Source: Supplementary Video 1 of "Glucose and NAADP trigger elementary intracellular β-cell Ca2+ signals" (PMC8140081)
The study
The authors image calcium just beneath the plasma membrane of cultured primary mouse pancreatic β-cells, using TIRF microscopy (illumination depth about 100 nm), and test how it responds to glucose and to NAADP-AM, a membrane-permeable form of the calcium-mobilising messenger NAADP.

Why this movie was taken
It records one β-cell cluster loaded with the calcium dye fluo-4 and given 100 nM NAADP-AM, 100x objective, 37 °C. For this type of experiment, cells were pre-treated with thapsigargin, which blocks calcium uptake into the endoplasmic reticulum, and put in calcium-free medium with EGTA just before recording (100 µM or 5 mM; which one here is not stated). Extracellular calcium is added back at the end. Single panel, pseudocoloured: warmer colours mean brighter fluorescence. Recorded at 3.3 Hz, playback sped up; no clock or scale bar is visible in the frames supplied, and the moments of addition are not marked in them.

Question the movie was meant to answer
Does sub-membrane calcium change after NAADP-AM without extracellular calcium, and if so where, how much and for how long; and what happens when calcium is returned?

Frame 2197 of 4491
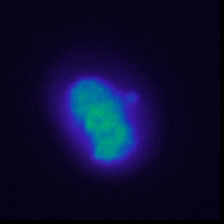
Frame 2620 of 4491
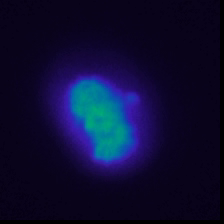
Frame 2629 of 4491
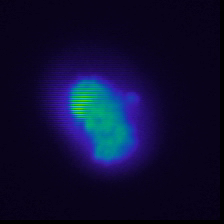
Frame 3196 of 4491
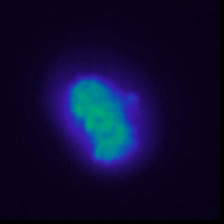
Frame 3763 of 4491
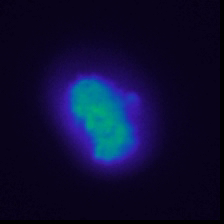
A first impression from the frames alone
A strong local burst is followed by a lasting bright patch at the same site. At 2562 and 2620 this flank is only weakly distinct from the rest of the end cell. The burst near 2625-2629 peaks there. By 2690 the flank carries a discrete bright patch, still there at 2818, 2946, 3196, 3330 and 3458, long after the rest of the burst has cleared. My notes treated the patches as pre-existing, but this one becomes prominent only after the burst. A local discharge may leave a lasting change: a continuing leak at an anchored store, calcium-driven adhesion or membrane insertion that brings cytosol closer to the glass, or dye released from a compartment. The first is active signalling and the others are remodelling or a dye effect, so the distinction matters.

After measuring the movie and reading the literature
Calcium burst leaves a lasting bright spot
In one insulin-secreting cell, one of three calcium bursts at the same place was followed at once by a small brighter spot that stayed until the end of the recording; whether it is a change in cell shape or dye, or a continuing calcium leak, was not tested, though its scaling leans toward shape or dye.

The test that would decide the cause, an inert or membrane dye in the same field, does not exist for this movie, so the step is established and its cause is not.

The first reader saw a strong local calcium burst in the end cell and, afterwards, a bright patch on the same flank. I recovered relative brightness by tracing the false-colour scale and measured the patch against the rest of the same cell.

The observation holds. The burst is centred within two pixels of the later patch. Contrast was steady at about 4 units, spiked to 43, settled at 10-12, and stayed there until calcium was re-added more than 1600 file frames later. A control area in the same cell did not follow. The step beat every other site at that time and every tested time at that site, and the cell did not shift. One correction: this flank already had weak, wandering contrast (3 to 7 units since about frame 1800), so the burst doubled a faint patch and did not create one.

The count is small. Three bursts were seen at this site (1873, 2625, 2849) and only the strongest, 2625, left a step beyond placebo. Across the cluster, 9 of 29 bursts passed an uncorrected 5% test. A second candidate, at 2025, coincides with a rise of the whole end cell and had begun before the burst, so I do not count it.

What is it? Re-added calcium gives a partial test. A steady leak should add a roughly fixed signal; more dye near the glass should multiply whatever calcium is present. When the cell brightened more than threefold, the patch excess rose from 1.8 to 5.6 and its ratio stayed at 1.06. The cell's other fixed features predict 5.4 from the pattern just before re-addition and 1.4 from the pre-burst pattern; the raw colour scale agrees in direction. But a leak prediction falls only about 1.8 error sd short, the linear scale is read from a figure colour bar, and calcium could re-enter preferentially there. A footprint or dye change is favoured, and a leak is not excluded. A protrusion nearby was already brightening before the burst, so cause and order are also open.

The second movie appears frame-differenced and cannot show a lasting step. The paper reports brief events and a ramp, which it subtracts frame by frame; its figures do not show a local residue. The nearest paper opened describes a diffuse sustained IP3 release mode, not a local residue. What is left as new is one case in one cell, useful mainly as a caution about reading single-colour TIRF brightness as calcium.

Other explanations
(1) Continuing calcium leak from an anchored store, about 20%. For: starts at the burst, holds >1600 file frames, creeps upward; bursts recur there. Against: excess grows about 3-fold with global calcium; no further step at 2849.
(2) Dye released from or retained in a compartment, or an organelle parked in the field, about 17%. Gain-like scaling fits if the dye stays put; free dye would diffuse away (inference). No organelle marker in this cell.
(3) Slow wandering of a pre-existing bright area, coinciding with a burst, about 10%. For: contrast had already moved between 3 and 7, and large local steps occur elsewhere in the cluster, some with no sampled burst at that site. Against: sharp change within one to two samples of the burst.
(4) Display, compression, focus or drift artefact, about 3%. Against: local, lasting, same-cell control flat, shift 0.01 px, other cells little changed (178.1 to 180.5, 170.8 to 172.2). The stripes at 2625 are interlacing in that sample only.

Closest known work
Nearest: PMC7253181 (opened, passages): IP3 signals in TIRF have brief puffs plus a sustained mode; same in that a sustained signal accompanies local events; differs because that mode is spatially diffuse and ER-based, while this patch is local, follows one burst, and ER uptake is blocked. Left as new: a lasting brightening confined to one burst site, seen once.
PMC8140081 (source, opened): same movie; brief events and ramp, no residual local step. PMC5222721 (opened, passages): lysosomal calcium release leads to lysosome fusion and lasting spine growth in neurons; a precedent for structure change after release, different cell and assay. PMC4571866 (opened, passages): NAADP and acidic stores in mouse beta cells; no lasting patch in the passages read. PMC1876815 (opened, passages): TIRF footprint in chromaffin cells; no calcium-linked footprint step in passages read. PMC8302619 (not opened; abstract only): puff sites are IP3 receptors tethered to actin. Eight searches found no match; they cover open titles and abstracts only.

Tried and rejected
General rule that bursts leave steps: steps beyond placebo at p<0.05 (uncorrected) for 9 of 29 bursts, several others with too few placebos, and sizes mostly small; not supported. The 2025 burst as a second case: dropped as evidence, because contrast there was already rising before the burst and the whole end cell brightened at that time (150 to 162), so the local step is confounded with a cell-wide rise. Large early steps near 1073 (111,145) and 1177 decay or have no sampled burst at that site. Drift rejected (0.01 px). Movie 2 unusable as a repeat. Absolute time: playback resampling unknown, so durations are in file frames. Not run: test with calcium-insensitive dye, membrane dye or organelle marker (no such data).

